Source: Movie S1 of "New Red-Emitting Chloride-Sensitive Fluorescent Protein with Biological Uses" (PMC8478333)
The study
The authors work with mBeRFP, a fluorescent protein that emits in a green and a red band, make point mutants of it, and test the proteins as possible chloride sensors in solution and in living cells.

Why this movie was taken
It compares the original protein with the double mutant S94V-R205Y inside HEK-293 cells. The cells are treated with α-toxin, which perforates the membrane so that chloride inside is clamped to the chloride outside. Top row: mBeRFP; bottom row: mBeRFP-S94V-R205Y. Columns: green channel, red channel (dark red to yellow intensity colours) and red-to-green ratio map (labelled DELTA; no colour bar in the frames seen). Excitation is probably 375 nm, as in the paper's one-photon imaging. At right, the chloride concentration is printed (0 to 200 mM, apparently six steps) and a graph plots ratio change against chloride, with an arrow marking the current step. This is a concentration series; no clock or scale bar is shown, and the same cells may not appear at every step.

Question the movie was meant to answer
How do the green signal, the red signal and their ratio behave for each protein at different chloride concentrations?

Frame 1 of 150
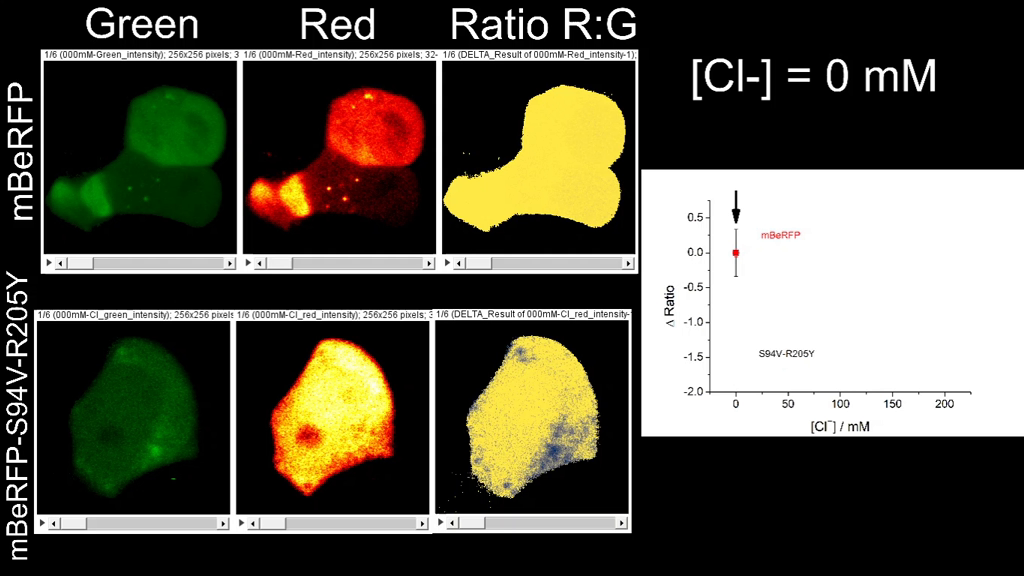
The cells are at their zero-chloride baseline. These HEK-293 cells express a protein whose chromophore emits in two bands. In mBeRFP, red emission has been proposed to follow excited-state proton transfer from the chromophore's tyrosine hydroxyl to an acidic side chain (PMC3688735). In a related mKate variant, green was assigned to a neutral chromophore lacking that route (PMC3161743), so green here probably comes from chromophores that do not transfer the proton. Chloride binding nearby could quench one band more than the other, and the S94V and R205Y changes presumably alter that pocket or access to it. Intact cells regulate their own chloride, so α-toxin pores, about 1.4 nm wide at their narrowest (PMC5198559), are used to let chloride equilibrate while proteins of this size should largely stay inside.

The mBeRFP cells express very different amounts of protein, yet their ratio is nearly uniform, as expected if the ratio cancels protein amount, although almost the whole map sits at the top of its display scale and could hide differences. Puncta in the dim cell stand out in both bands, more in red, and are probably lysosomes or aggregates holding the protein. The mutant cell is bright in red and faint in green. A large oval with weaker green, probably the nucleus, holds a darker nucleolus-like spot, and the low-ratio patches lie in the cytoplasm around it, one at a green-rich punctum. Autofluorescence, immature protein or chloride kept inside organelles could cause them. Both proteins are plotted at zero change, one point over the other, so no chloride response can be judged yet.

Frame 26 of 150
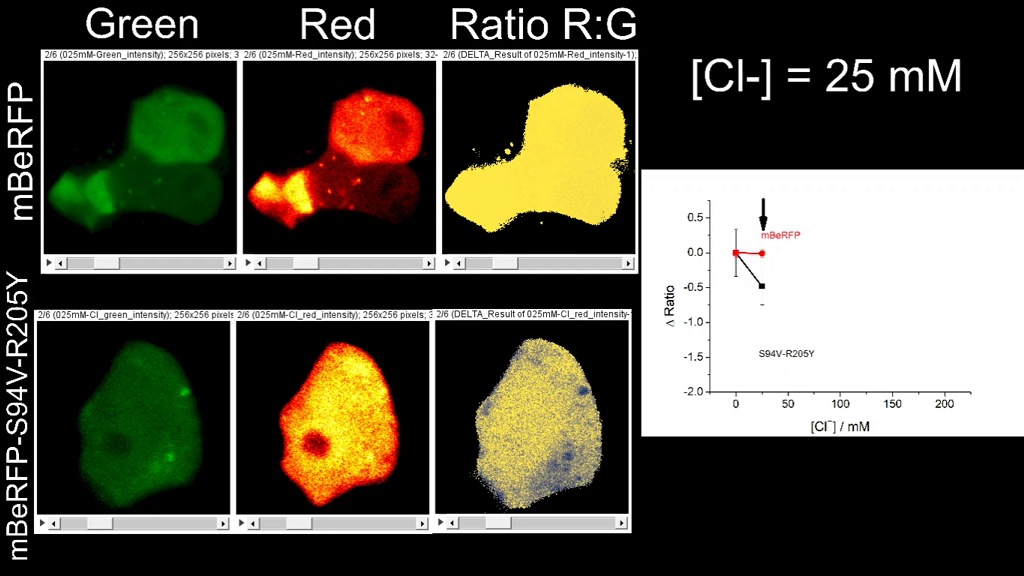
The double mutant now reports chloride: at 25 mM its red emission weakens by about 15% while green rises by a similar fraction. Its ratio falls across most of the cell, and the graph's mutant point drops to about −0.5. Chloride probably enters through the α-toxin pores, binds near the chromophore and favours non-radiative decay of the red-emitting form; the images cannot separate this from altered proton transfer.

mBeRFP cells gain roughly a tenth or more in both bands, and their plotted ratio stays near zero. Their green gain is about as large as the mutant's, so the mutant's green rise need not be a chloride effect; a shared change in cell thickness, focus or excitation could cause it. What sets the mutant apart is that its red falls while mBeRFP's rises. This argues against a general effect of the solution on the parent protein, although mBeRFP's ratio map is still mostly clipped. Bleaching or pH sensitivity specific to the mutant remains possible, and the error bars are sizeable.

The mutant cell's concave edge has filled out and its footprint grows by about 6%, suggesting modest swelling or spreading after perforation, or a focus shift. Its low-ratio spots still coincide with green-rich puncta in the cytoplasm beside the probable nucleus, supporting a local source there rather than a bath effect.

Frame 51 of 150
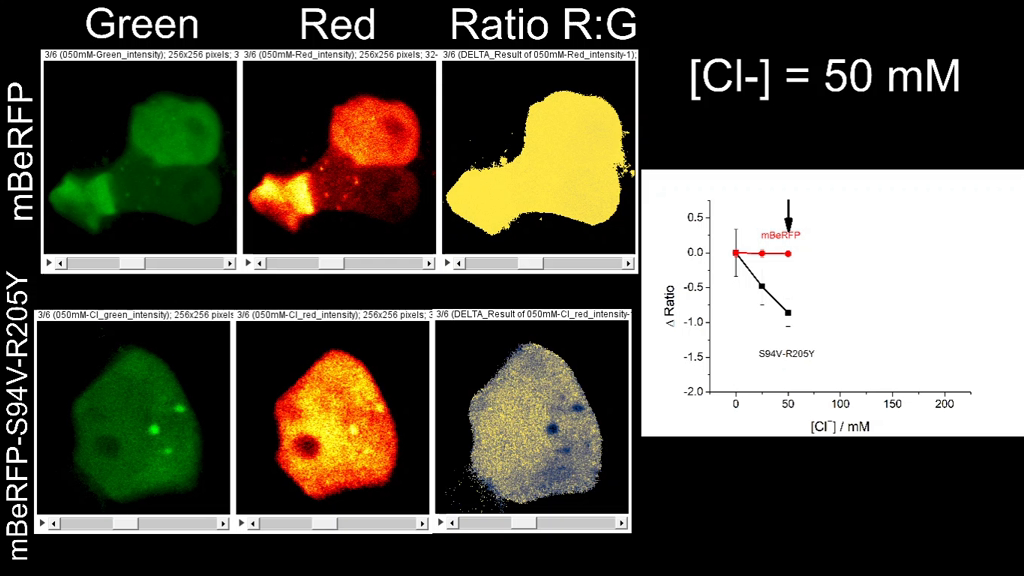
The double mutant is still binding chloride as the clamp rises to 50 mM. Its red emission weakens by another eighth or so while diffuse green rises by about 15%, and its plotted ratio falls from about −0.5 to −0.9. This second 25 mM step lowers the ratio about four-fifths as much as the first, so the binding sites are probably far from saturated, though the error bars are too wide to estimate an affinity. The dark round region is probably a nucleolus, since it lies within the large oval that looks like the nucleus. It holds much less protein than its surroundings yet barely stands out in the ratio map, as expected where only protein amount differs.

mBeRFP stays at zero change. Its cells gain slightly in both bands and remain uniform in ratio, although clipping could still hide small shifts.

The mutant's green puncta are brighter, and at least one now stands out in red too. This weakens the autofluorescence reading: they may be lysosomes holding mutant protein, where acidity or lysosomal chloride, reported near 108 mM in other work (PMC5526669), could keep the ratio low beyond the toxin's reach.

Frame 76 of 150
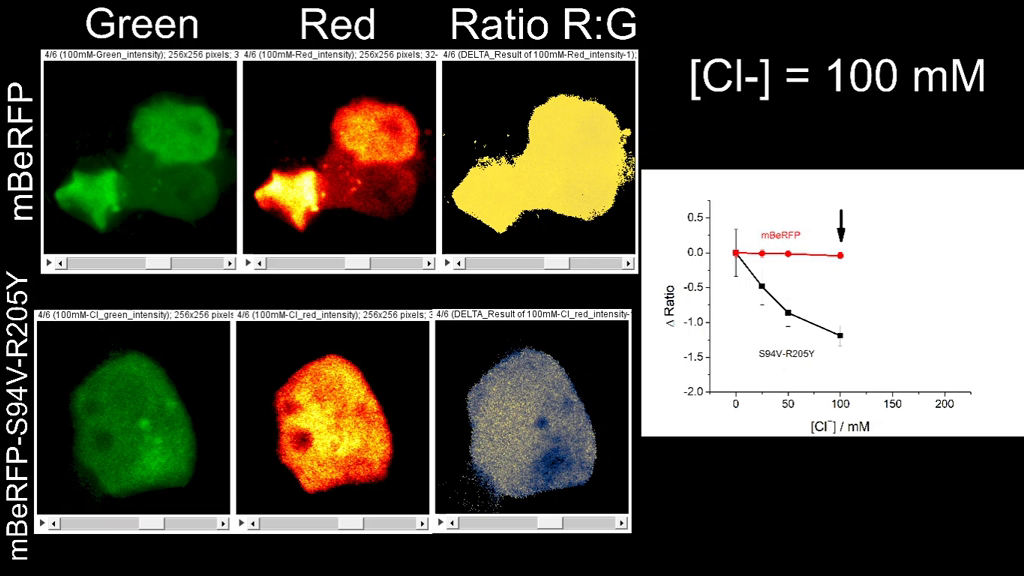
The double mutant keeps responding as chloride reaches 100 mM, but each added millimolar now does less. Its plotted ratio falls from about −0.9 to −1.2, so this 50 mM step lowers it slightly less than the previous 25 mM step did. That bend suggests the binding sites are filling, probably with an affinity of tens of millimolar or weaker. The cell's red emission is almost unchanged here while diffuse green rises by about a quarter.

mBeRFP puts this in context: all of its cells brighten at this step, by about a quarter in green and 15 to 23% in red, while the plotted ratio stays near zero. A shared gain, from cells rounding up and thickening or from focus or excitation, would lift both proteins. The mutant's red fails to rise with it, so quenching of the red-emitting form can account for much of its lower ratio, and a chloride-driven increase in green is not required.

Several mutant puncta have faded or left focus, while the broad, green-rich, low-ratio region beside the probable nucleus has strengthened. Clustered endolysosomes could produce it, but without an organelle marker, uneven chloride or autofluorescence remains possible. The mutant cell's footprint has also shrunk by several percent, and the upper mBeRFP cell gains a hazier outline with fragments nearby, both compatible with toxin or osmotic stress.

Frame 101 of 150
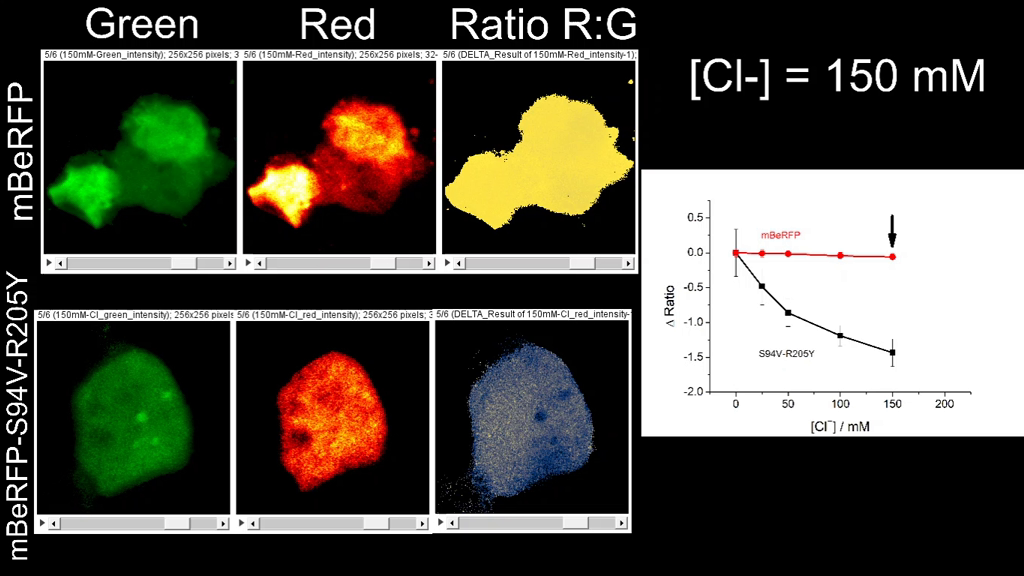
The double mutant is still taking up chloride at 150 mM, but its sites are filling: this 50 mM step lowers the plotted ratio by about 0.25 (to roughly −1.4), against about 0.3 for the previous one. If one site sets the ratio, the curve fits half-saturation roughly near 85 mM, though the error bars allow a wide range. Red emission drops by nearly 30% across the cell while diffuse green holds, the clearest sign so far of quenching of the red-emitting form. mBeRFP's red does not fall in this way, which argues against bleaching common to both proteins, but bleaching specific to the mutant is not excluded.

mBeRFP cells change shape strongly. The upper one becomes ragged and hazy at its edge, with its bright core contracted, and rounded fragments lie outside it, probably blebs or debris from toxin injury. The plotted ratio still stays within about 0.06 of zero, so shape change alone does not mimic the mutant's response.

In the mutant cell, extra dark patches appear in red within the probable nucleus, perhaps other nucleoli coming into focus. The broad low-ratio region has become more diffuse but stays in the same cytoplasm beside the nucleus, and discrete green puncta still coincide with low-ratio spots. A standing group of organelles whose contrast varies with focus would fit, but their identity remains unknown.

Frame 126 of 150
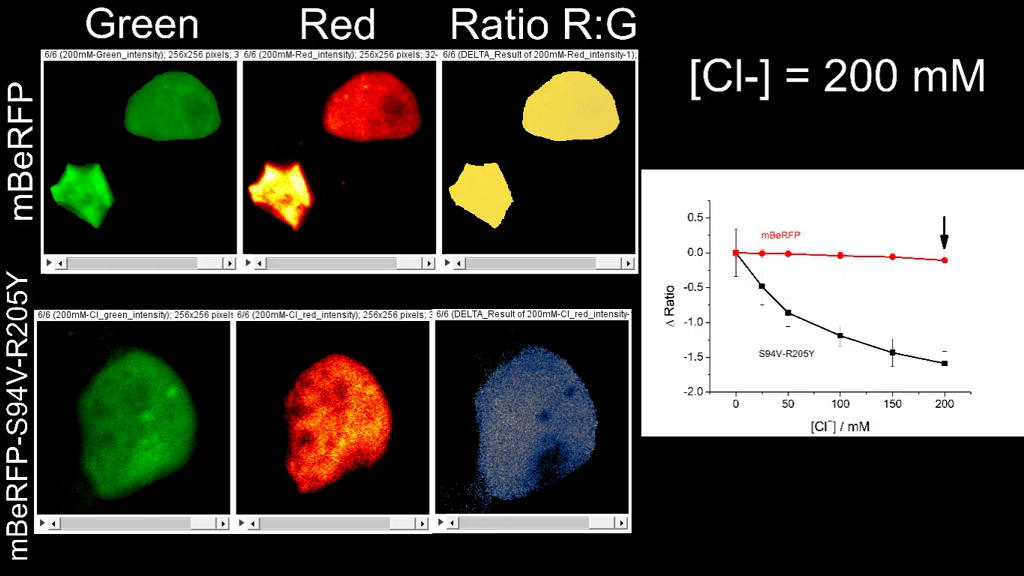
The double mutant's response flattens but shows no plateau at 200 mM. This last 50 mM step lowers its plotted ratio by only about 0.15, to roughly −1.6, and its ratio map falls again across most of the cell. Its red emission is similar to before, and green rises by about a tenth. The full curve is compatible with one weak site half-filled near 90 mM and about 70% occupied now, leaving about a third of the sites empty, though that is a rough estimate.

mBeRFP drifts to about −0.1, perhaps from weak chloride sensitivity or a general salt effect, but far less than the mutant. Its ratio map has come slightly off the top of its scale, and its upper cell dims more in red than in green, both in line with a small real fall. The dim neighbouring cell is missing from both bands, whereas the brightest cell keeps nearly the shape and brightness it had at 150 mM, so this is probably the same field. The dim cell may have lysed, detached or lost its protein. The upper cell has moved and become smooth and flat-sided. Its green edge is cut sharply, so tighter masking also shapes these outlines.

The mutant's low-ratio region is strong again in the cytoplasm beside the nucleus. It has occupied this place since the baseline with varying contrast, which favours a resident organelle cluster seen through changing focus over a gradient newly set up by chloride.

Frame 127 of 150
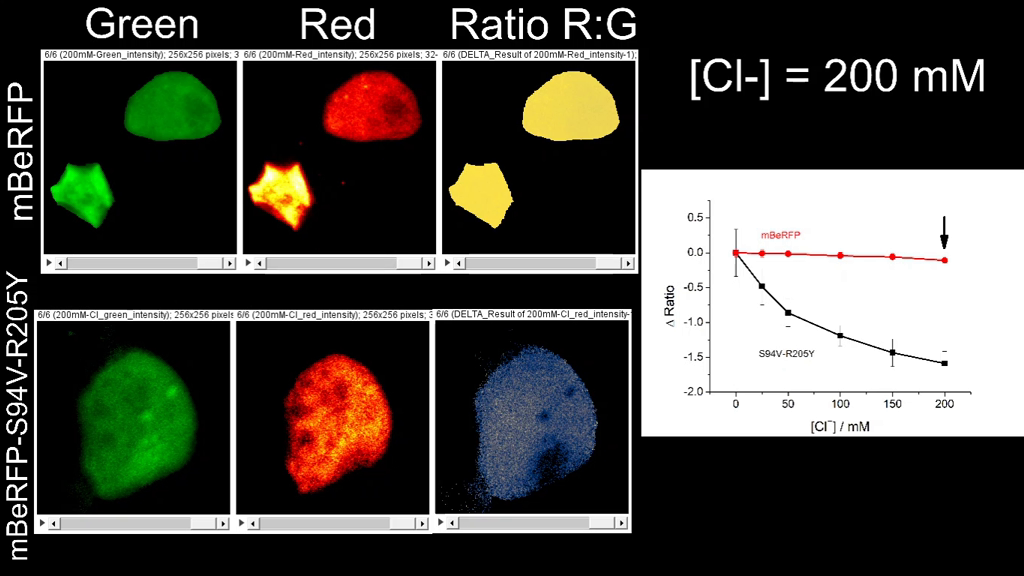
Neither protein changes visibly here: the cells at 200 mM chloride look the same in green, red and ratio, and both plotted points stay put. This is the same still held on screen, so it cannot show that chloride binding has reached equilibrium, nor does it test for bleaching or organelle movement. The series compares one state per concentration and says nothing about how fast chloride enters through the α-toxin pores or binds the mutant.

The contrast between the proteins is the main result: mBeRFP sits near −0.1 and the double mutant near −1.6 after the same chloride series. As the two differ only in S94V and R205Y, these changes are the likely source of the chloride sensitivity, although the single mutants are not shown and the salt or pH response of the mutant alone is not tested here.

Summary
MBeRFP emits in green and red; red has been proposed to follow proton transfer from the excited chromophore (PMC3688735). α-Toxin pores should let cytosolic chloride follow the bath. At 0 mM (frame 1), the double mutant is strongly red and faintly green. Its plotted ratio then falls to about −0.5 at 25 mM (frame 26), −0.9 at 50 mM (51), −1.2 at 100 mM (76), −1.4 at 150 mM (101) and −1.6 at 200 mM (126). Over the series its displayed red roughly halves while diffuse green rises about 1.7-fold. mBeRFP green rises about as much, by 1.6 to 1.9-fold up to 150 mM, with red rising too, so the mutant's distinctive change is the loss of red. Chloride probably binds near the chromophore and quenches the red-emitting form, perhaps also altering proton transfer. Each added millimolar does less, as expected when sites fill, but no plateau appears; one weak site, half-filled very roughly near 90 mM, would fit. mBeRFP's ratio stays near zero, reaching about −0.1 at 200 mM, even as its cells change shape and brightness. Each concentration is a single still, and no clock is shown, so nothing can be said about speed.

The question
The movie answers it clearly for the ratio and partly for the separate bands. mBeRFP's ratio is almost unaffected by chloride: up to 150 mM its cells brighten together, in both bands up to 100 mM, and at 200 mM one dims, more in red. The mutant's ratio falls at every step. In raw display terms, falling red and rising green contribute about equally; judged against mBeRFP, whose green also rises, the loss of red is the part specific to the mutant. Frames 1, 26, 51, 76, 101 and 126 show this; 1 against 126 is clearest. The mutant's red stalls from 50 to 100 mM, just when mBeRFP brightens most, and falls sharply at 150 mM, so a shared gain probably makes the single bands less regular than the ratio. Focus, mutant-specific bleaching, pH and display scaling are not excluded, mBeRFP's map is mostly clipped, and returning to zero chloride is not shown.

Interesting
1. The mutant cell holds green-rich, low-ratio puncta, clearest at 50 mM, and a low-ratio region in the cytoplasm beside the probable nucleus at every step, strongest at 100 and 200 mM. mBeRFP puncta instead stand out more in red. Endolysosomes holding mutant protein, with high chloride or low pH inside, could explain this; autofluorescence or immature protein remains possible. Confidence is low to moderate. Test with LysoTracker or LAMP1, bafilomycin, and untransfected cells.

2. Green rises in both proteins as the series proceeds. Because it scales with expression in mBeRFP cells, it looks like a common gain from cell thickening, focus or excitation more than chloride shifting the mutant's emission to green. Confidence is moderate. Test with purified-protein spectra and lifetimes at fixed pH and ionic strength, a chloride-insensitive reference protein, and by washing chloride out.

3. The mBeRFP cells deteriorate: ragged edges and fragments appear by 150 mM, and by 200 mM the dim cell is missing from both bands. The mutant cell's footprint also shrinks by about 13% from 25 to 200 mM. Toxin injury or osmotic stress could cause this; masking contributes to the sharp outlines at 200 mM. Confidence is low to moderate. Test with timed imaging, matched osmolarity, no-toxin controls and a retained dye.

